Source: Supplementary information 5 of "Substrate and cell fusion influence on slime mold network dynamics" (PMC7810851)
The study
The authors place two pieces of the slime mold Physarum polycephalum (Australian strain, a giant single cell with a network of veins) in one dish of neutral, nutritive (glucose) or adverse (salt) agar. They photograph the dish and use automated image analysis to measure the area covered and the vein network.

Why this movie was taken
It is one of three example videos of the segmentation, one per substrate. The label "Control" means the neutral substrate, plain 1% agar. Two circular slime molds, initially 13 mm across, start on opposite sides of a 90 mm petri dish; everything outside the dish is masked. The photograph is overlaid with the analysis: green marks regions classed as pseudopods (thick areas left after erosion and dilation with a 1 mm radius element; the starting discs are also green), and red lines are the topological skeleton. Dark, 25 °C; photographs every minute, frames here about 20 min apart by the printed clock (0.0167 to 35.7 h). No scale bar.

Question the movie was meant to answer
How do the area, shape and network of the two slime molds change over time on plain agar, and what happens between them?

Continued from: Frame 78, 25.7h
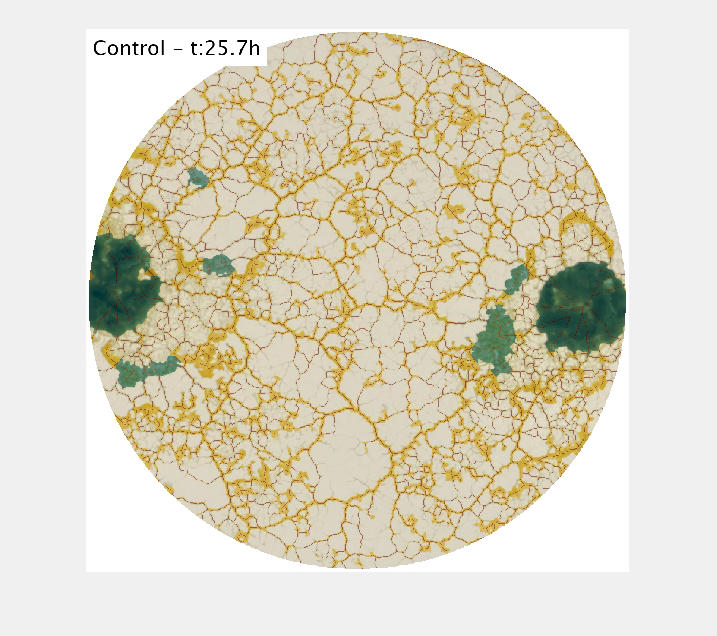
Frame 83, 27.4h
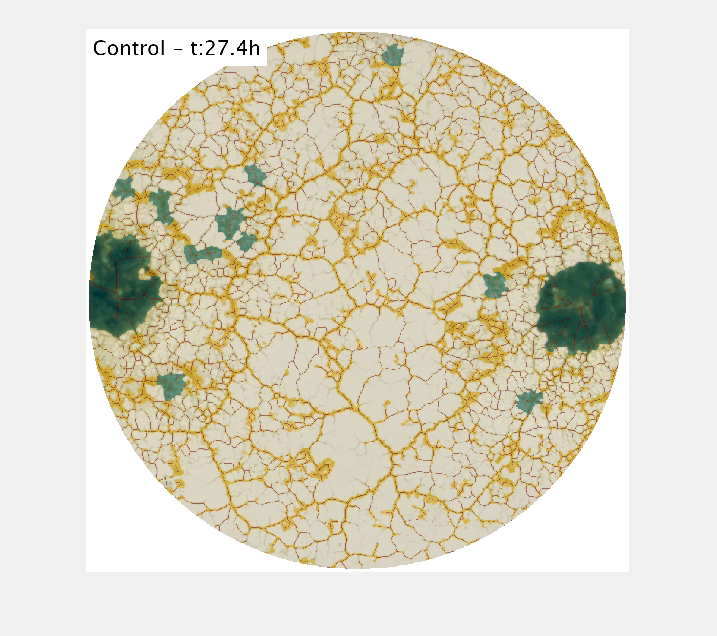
The fused plasmodium again moves its strongest re-exploration, this time from one large fan beside the right cell's old disc to many small fronts. The right fan shrinks from 26 h, is in pieces by 27 h and is strands and mesh by 27.4 h, a life of about two hours. Meanwhile lobes come and go above and inward of the left disc, and by 27 to 27.4 h a cluster swells around and into a sparsely veined opening there. Below that disc, thickening switches to a neighbouring site between 26.7 and 27 h, probably because inflow changes branch rather than one lobe crawling.

The sheet left by the earlier left fan opens into fine mesh. The short outgrowths of the lower left and lower right are largely withdrawn, and the lower middle keeps coarsening, while the upper left mesh thickens and a lobe forms at the upper margin. Cytoplasm from this pruning could supply the new fronts, though its path cannot be seen. Trunk veins and discs persist.

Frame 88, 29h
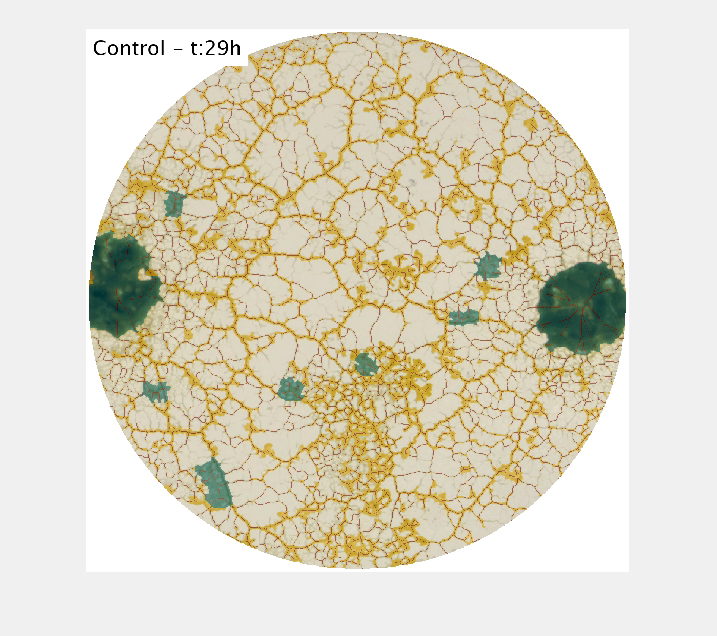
The fused plasmodium now re-enters the lower middle, the region it pruned most heavily, which shows that abandoning ground is temporary. A small outgrowth in the large opening there inflates by 27.7 h, enlarges by 28 h, then breaks into smaller lobes over fine mesh. Separate buds swell across the neighbouring trunk vein from 28.4 h, and by 29 h the patches join in a mesh reaching from near the lower margin almost to the dish center, with lobes at its upper edge. Many veins probably sprout where inflow is high, rather than one front crawling across. Slime avoidance, if acting, is evidently not absolute.

The trunk beside the opening loses its distinct outline in this mesh by 29 h, so trunk veins are less permanent than my earlier notes suggested.

In the lower left, another lobe grows from 28 h into a band about 8 mm long along a persistent trunk. Meanwhile the cluster inward of the left disc drains by 27.7 h and the upper mesh coarsens, possible sources of this cytoplasm. The discs do not visibly shrink.

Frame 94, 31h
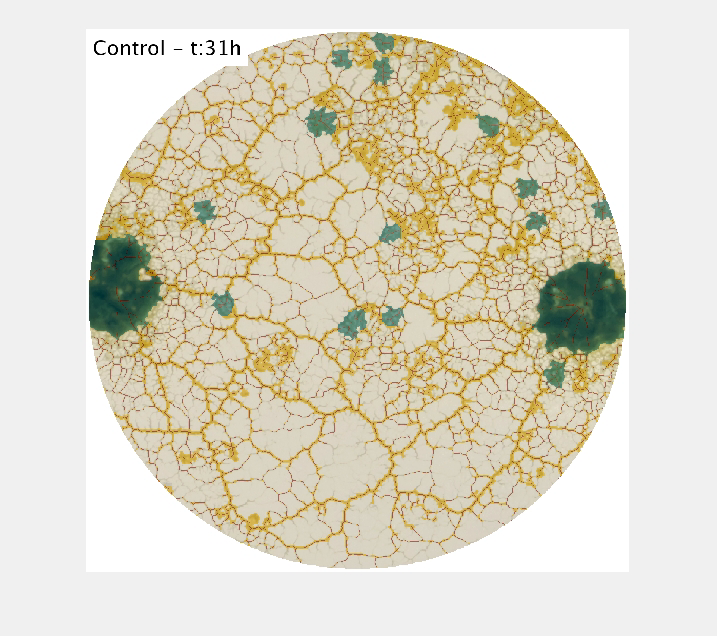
The fused plasmodium now shifts re-exploration from the lower middle to the upper half, on the side of the right disc. The lower patch behaves like a travelling front: its upper lobes enlarge by 29.4 h while the mesh behind them thins, and most of the lower patch is pruned by 30.4 h. Its leading edge has moved about 7 mm by 31 h, with lobes swelling into a formerly open loop near the dish center. A distinct trunk then stands out again in the pruned area, so last note's doubt about trunk permanence may have been only masking by fine mesh.

Meanwhile, scattered buds in the upper half multiply from 29.4 h. By 30 h they form patches of fine mesh, and by 31 h lobes line their outer edges, reaching the upper margin and the right flank. The lower-left band lasts until 29.7 h, then drains within about 20 min. The pruned lower network probably supplies this growth, since neither disc visibly shrinks, but the flow path is not visible.

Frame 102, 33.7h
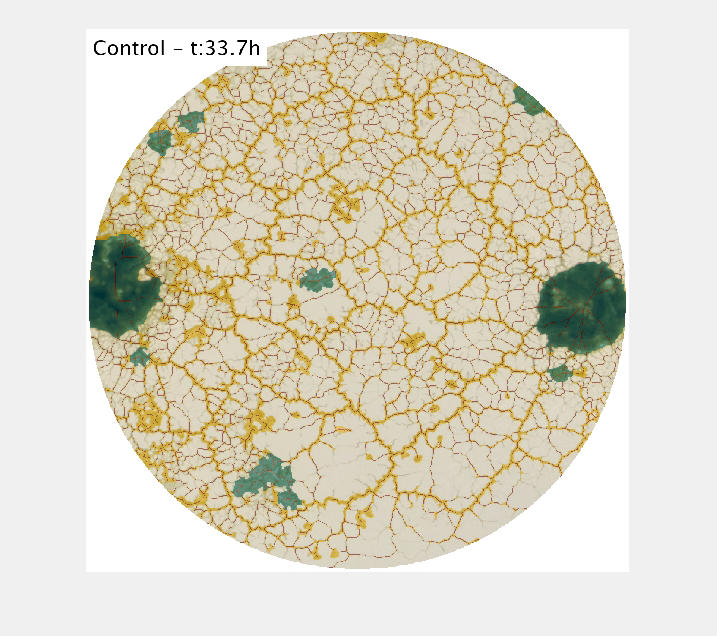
The fused plasmodium now swings its re-exploration from the right-disc side to the left-disc side. The upper-right lobes still swell at 31.4 h, but nearly all drain by 32 h, along with those near the dish center. As the fine mesh they leave coarsens, a long trunk toward the right disc stands out by 33.4 h, consistent with flow favoring fewer channels.

On the left, many buds swell in the upper half and beside the disc from 32 h, then mostly thin by 33.4 h. In the lower left, scattered buds thicken until 32.7 h, and within about 40 min a fan inflates beside the large opening, reaching roughly 11 mm across by 33.7 h. The order suggests cytoplasm moving leftward, but local inflation could produce the same pattern.

The bias is not absolute: by 33.7 h new lobes swell at the upper-right margin and in a mid-dish loop. Neither disc visibly shrinks, so recycled mesh remains the likelier source.

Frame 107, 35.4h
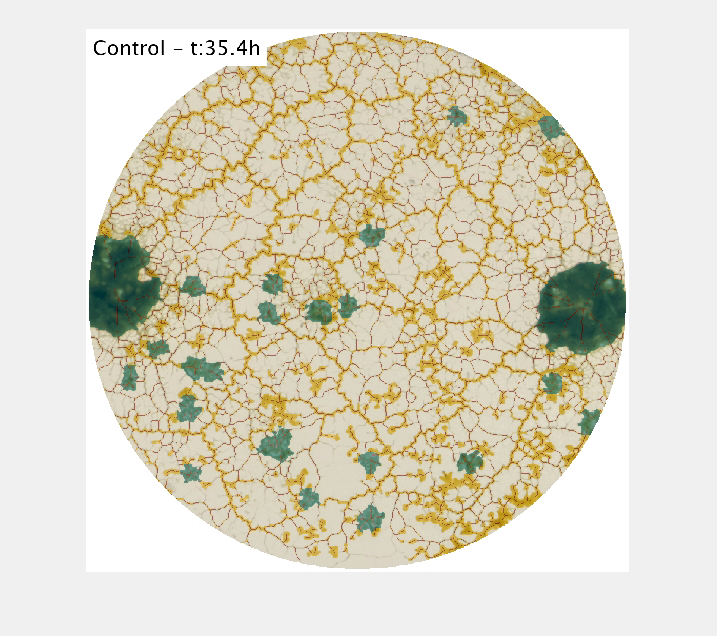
The fused plasmodium switches from a few large fronts to many small ones, swelling almost together. The lower-left fan collapses into mesh by 34 h, while the upper-right margin lobe expands to about 11 mm. A comparative lull follows: most mid-dish lobes thin by 34.7 h, although the upper-right lobe persists. Short buds multiply across the lower right by 35 h. Within the next 20 min or so, about a dozen and a half lobes, mostly 3-6 mm across, swell beside the left disc, in mid-dish and through the lower half, including the sparse lower-right margin, as the upper-right lobe shrinks.

Such wide synchrony could reflect a pressure or flow surge shared through the network, or an outside disturbance. It is also the largest change between successive frames in the whole movie, as much as the network usually changes in about 80 min, so a lapse in the recording cannot be excluded, and the lobes may have formed less abruptly than they seem. Several lower-left and central trunks become visibly thinner by 35.4 h, so trunks, not only pruned mesh, may supply cytoplasm. The discs hold their size. This outbreak on both sides weakens my earlier suggestion of a leftward swing.

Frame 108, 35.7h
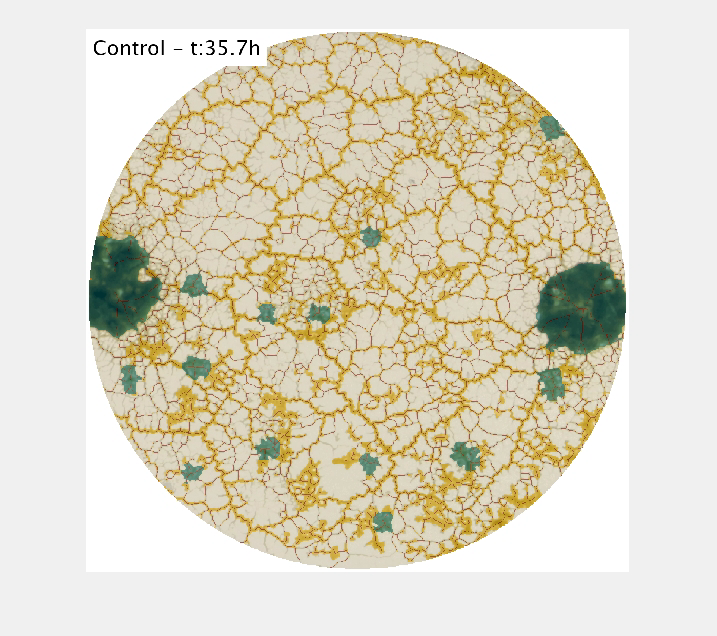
The fused plasmodium lets its outbreak subside, and fronts that swelled almost together now follow separate courses. About a third of the lobes fall below the pseudopod threshold within some 20 min. Several leave fine mesh, as beside the lower middle opening, where a lobe becomes a strip of strands. The largest lower-left lobe shrinks from about 6 to 4 mm, yet the lobe below the right disc grows and a new finger reaches about 4 mm into that opening. The surge was therefore probably a brief shared rise in inflow, with local competition then deciding which tips keep it.

Some central and lower-left trunks look thicker again, so the thinning I noted at 35.4 h may have been a passing drain rather than lasting loss.

Both discs keep their size to the end of the movie. The two cells have become, very probably, one plasmodium that keeps recycling its network over crossed agar, with no sign of separating or settling.

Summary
A Physarum plasmodium is one giant cell whose contractile cortex pumps cytoplasm through veins. Pressure inflates fans where the cortex yields; behind them, busy channels become veins and little-used ones are resorbed. The pumping itself is known from other work (PMC10234634) and is not visible here.

Both cells stayed compact for about 2 h, probably recovering from cutting, then pushed out fans that had merged into arcs by 3.68 h. From 4 to 12 h, each cell alternated between fronts: rims thinned, refilled and advanced again, while the mesh behind coarsened into radial veins. The cells touched at about 11.3-12 h. Stout strands joined at the upper contact by 12.3-12.7 h, and veins linked disc to disc without interruption from about 14 h, so they very probably fused.

Free agar ran out at about 16 h. The shared network then kept re-exploring crossed ground until 35.7 h, inflating lobes, leaving fine mesh and pruning it. Most trunk veins lasted longer than the mesh, and the discs' outlines shrank by only about 8%.

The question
The movie answers partly. Area and shape are clear until about 16 h: two round discs (0.0167 h) become arcs with mesh behind (6.68 h), then lobed networks meeting mid-dish (12 h) and filling the dish. The labelled plasmodium grows about sevenfold and levels off after about 20 h, while thick pseudopods outside the discs peak near 6 h. After that, the dish sets the outer shape, and change lies in the network, which is remodelled without settling (27.4 and 35.7 h).

Between the cells, approach, contact and probable fusion are seen (11.3-14 h). Lasting avoidance is not supported, and attraction is not shown because outer flanks also advanced. Fusion is inferred from continuous veins, not visible flow. One dish cannot show what is typical.

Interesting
1. The discs nearly hold their size and darkness for 35 h while the network fills the dish. They may be a reserve, or residue that no longer takes part; thinning would be hard to see. I am confident of the persistence, unsure of its meaning. Measuring thickness or tracking labelled nuclei, and removing a disc mid-run, would separate these.

2. About a dozen and a half lobes appear across the dish between about 35 and 35.4 h, then part company. A shared pressure surge is possible, but so is a disturbance such as light or vibration, or a lapse in recording, since this is the largest frame-to-frame change in the movie; confidence is low. The original one-minute photographs would show the true timing. Contraction mapping with environmental logging, plus cutting the linking trunks, would test the cause.

3. Large fans over crossed agar last about two hours, and pruned regions are re-entered (lower middle, 27.7-29 h). Slime avoidance, which depends on context in other work (PMC10770251), may yield when no clean agar remains, or slime may fade. I am confident of re-entry, unsure of the cause. Opening fresh agar late, or offering slime of different ages, would distinguish them.

